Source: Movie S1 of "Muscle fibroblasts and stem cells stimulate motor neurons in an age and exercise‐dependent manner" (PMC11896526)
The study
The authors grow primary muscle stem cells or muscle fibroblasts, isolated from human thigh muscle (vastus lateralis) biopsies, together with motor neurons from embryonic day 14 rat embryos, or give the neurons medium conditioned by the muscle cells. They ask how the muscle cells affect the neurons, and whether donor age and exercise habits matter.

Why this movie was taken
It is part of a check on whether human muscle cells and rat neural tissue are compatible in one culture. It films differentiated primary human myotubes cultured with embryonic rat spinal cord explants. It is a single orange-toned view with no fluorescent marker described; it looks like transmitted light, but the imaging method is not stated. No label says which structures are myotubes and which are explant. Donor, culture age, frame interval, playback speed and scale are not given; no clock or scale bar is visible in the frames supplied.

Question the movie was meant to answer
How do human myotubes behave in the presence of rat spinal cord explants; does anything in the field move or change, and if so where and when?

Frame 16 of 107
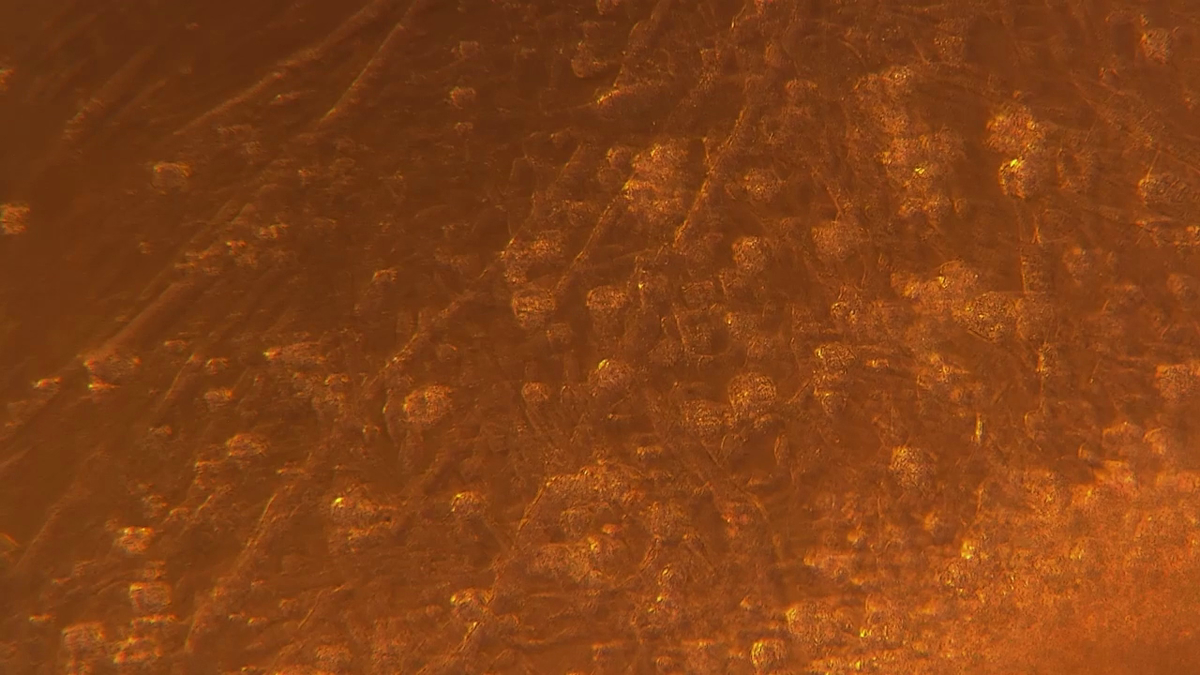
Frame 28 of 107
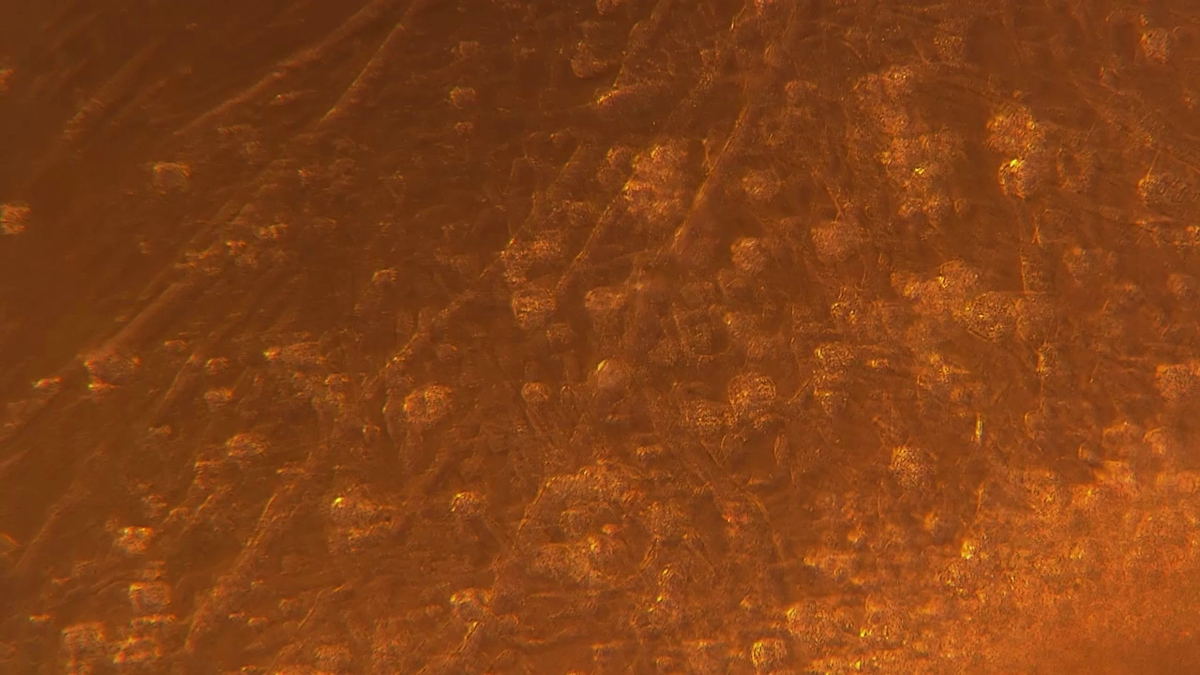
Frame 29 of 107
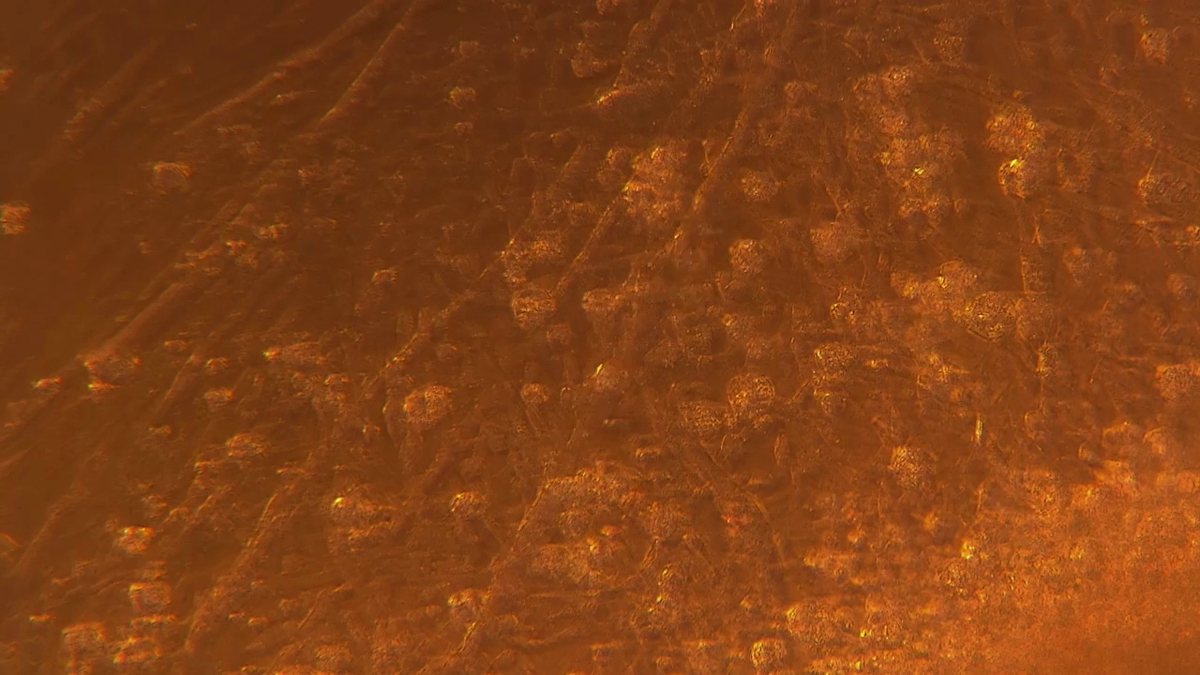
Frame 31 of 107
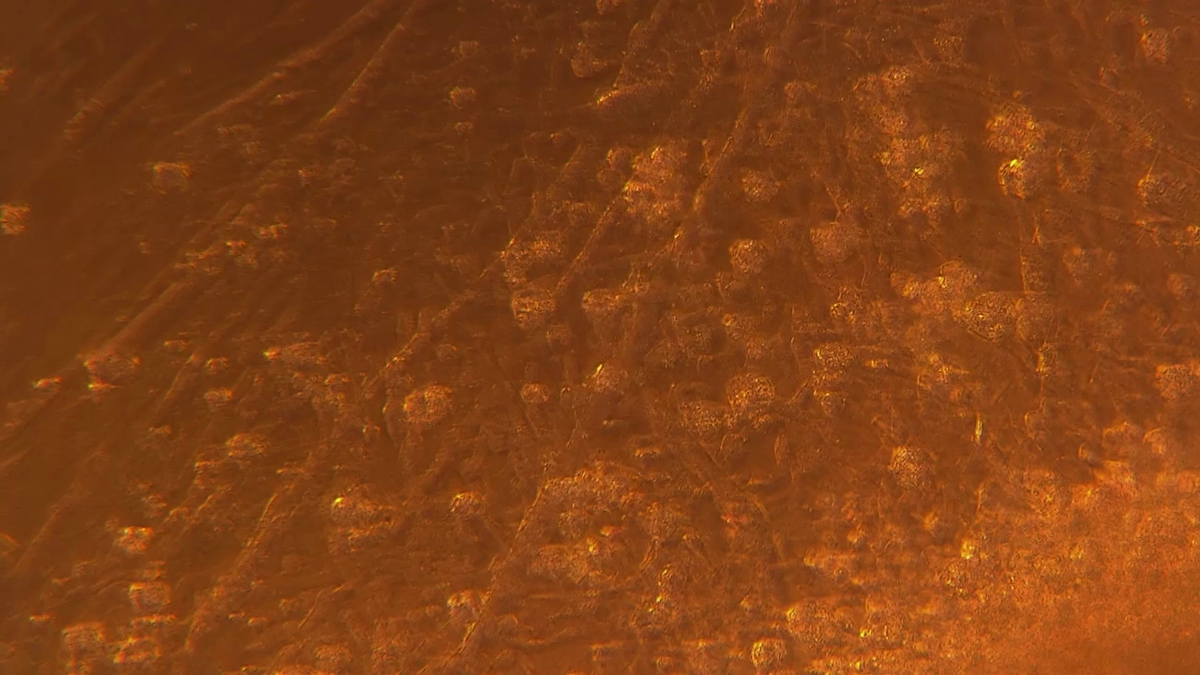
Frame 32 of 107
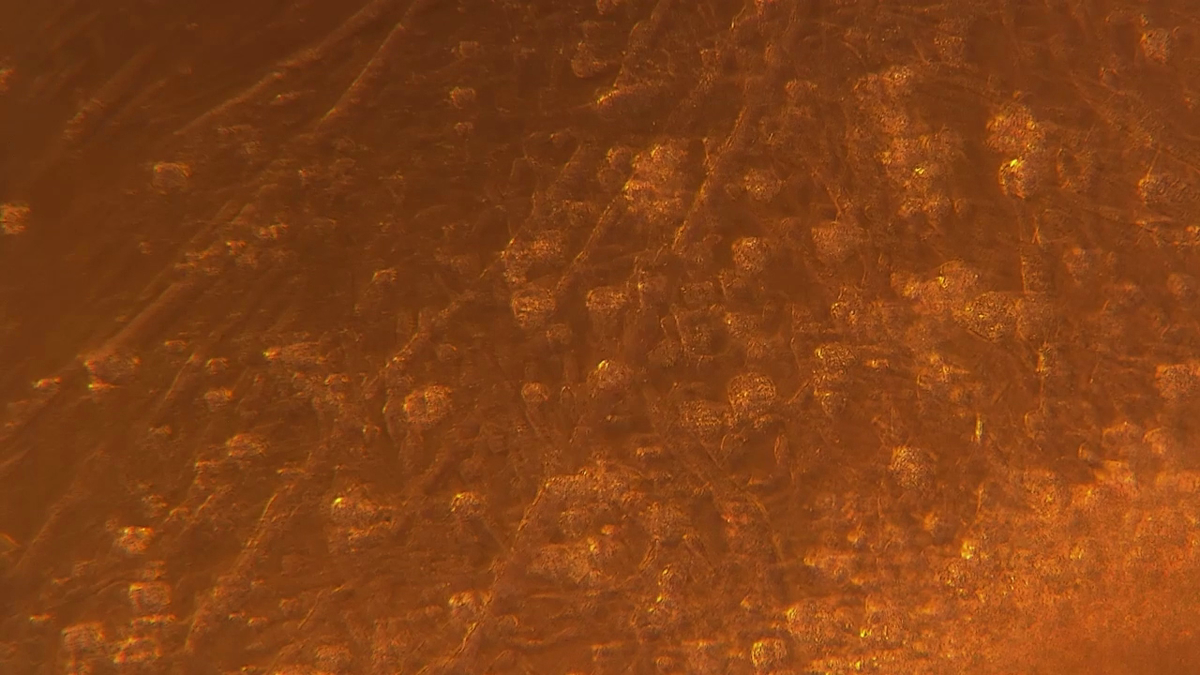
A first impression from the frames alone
Two widely separated sites twice start moving within a frame or two of each other, with little movement between them. Seen: the outer fibre and the explant-side tissue begin together near frame 11 (small) and again near frame 73 (larger). The tissue between them does not visibly carry a displacement across. Known: in human-rat cocultures contraction depends on acetylcholine receptors, and one motor neuron can drive several myotubes. Inference: repeated pairing of the same sites fits a shared input such as a small motor unit. One long fibre or a matrix strand out of focus, with its ends showing at both sites, would also fit. Two events are few.

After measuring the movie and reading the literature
Distant muscle strands twice start moving together
In one dish of human muscle fibres with rat spinal cord, a long outer fibre and a strand beside the presumed nerve tissue began moving within about one video frame of each other in two of two events, only one of them while the central fibres stayed still; whether a shared nerve signal or a hidden pull links them is untested.

What links the two sites was not tested: the movie has no calcium signal, no receptor block and no view of where the strands end.

What is seen is paired timing. A long outer fibre and a strand beside the presumed explant, about 550 pixels apart, start moving within about one frame of each other in two of two events. Their frame-to-frame movement matches better than in all 99 time-shifted comparisons; neither matches the central fibres.

The first event, at frames 10-11, is clean. Lower outer fibre and strand reach about 2 and 1.5 pixels; central fibres move 0.2 pixel or less and the tissue between 0.02-0.26 pixel. The outer fibre's upper part leads by about a frame. Two trackers agree, and the start is not on one of the codec's refresh frames. The second event, at frame 73, starts on a refresh after a nearly frozen frame. Central fibres follow within two frames, another strand moves, and intermediate tissue is dragged by up to about 0.6 pixel. So the first reader's 'little movement between' holds in one of two events.

Central fibres also contract at frames 28-31 while the lower outer fibre stays still; the strand is tugged by up to 0.6 pixel.

A shared nerve input fits (about 45%). The authors report contraction only with explants, and receptor blockers stop contraction in comparable cultures. A pull from below the picture fits almost as well (about 43%). Both structures leave by the lower edge, lower fibre and strand share a time course in event 1 (r 0.99-1.00), the strand moves at 44-70 degrees to its length, and displacement lines mostly meet 300-550 pixels below the frame, though not at a stable point. Also against one fixed unit: after frame 80 the strand and upper fibre go opposite ways, and clustering does not join strand to fibre.

Neither other movie has two distant sites. In S2, adjacent strands start within one frame in five of five contractions and relax 3-4 frames apart. S3 is a single beating strip.

The paper's caption already says 'synchronous contractions'; none of its five figures or its graphical abstract shows this experiment. The nearest paper opened, PMC7599749, reports human myotubes with rat explants contracting as a unified network, and PMC6151842 describes asynchronous and bundled contraction. What remains new is small: one timed distant pair, in one movie, out of step with the central fibres once.

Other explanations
1. Mechanical link outside the picture, about 43%, close to even with the best guess. Both structures leave by the lower edge. For lower O with P1 and P3, displacement lines meet ahead of both, at y about 1140-1230 in event 1 and 970-1070 in event 2, i.e. 300-550 px below the frame. P moves obliquely to transversely; lower O and P share a time course in event 1. Against: the meeting point is not stable (x about 150-170, then 300-380; P2 gives much farther points in event 1); C pulls down-left without moving lower O.
2. Link inside the picture, one strand with its ends showing, about 3%. Against: 0.02-0.26 px along the O2-P1 line in event 1.
3. Independent contractions coinciding, about 6%. Against: 0 of 99 circular shifts match as well; for: only two events.
4. Video artefact, about 3%. Compression makes false steps, but event 1's start lies off the refresh frames and two trackers agree.

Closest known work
Nearest, opened in passages: PMC7599749, human myoblast line with rat embryo spinal cord explants; by day 7 myotubes contract as a 'unified network' and stop with alpha-bungarotoxin. Same: synchronous contraction across myotubes with rat explants. Left as new: only a timed pair of distant strands (2 events, 1 movie) out of step with a central group.
PMC6151842 (passages), review: rat explants with human myotubes, contraction stopped by tubocurarine or bungarotoxin; in rat-rat cultures blocking inhibition turns asynchronous contractions of single myotubes into tetanic contractions of bundles. Already covers both asynchronous and grouped contraction.
PMC4958317 (passages): mouse fibres with rat explants; bundles contract in synchrony; aneural mouse fibres also twitch.
PMC7909653 (passages): contracting human myotubes innervated by rat explants; no synchrony measure found.

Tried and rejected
Whole-frame difference: dominated by codec refresh. Relaxation times in S1: fall on refresh frames 8, 16, 32, so not used. Wave along O: upper end leads lower by about 1.2 frames in both events, but coarse frames, codec skipping and slack bar a speed claim. In-field bridge: rejected by line profiles for event 1. K-means separates O from C but gives most of P its own cluster, not O's: against a single O-P unit. My earlier statement that S2 strands relax 3-10 frames apart was too wide; half-fall gives 3-4. No explant-free movie to use as a negative.

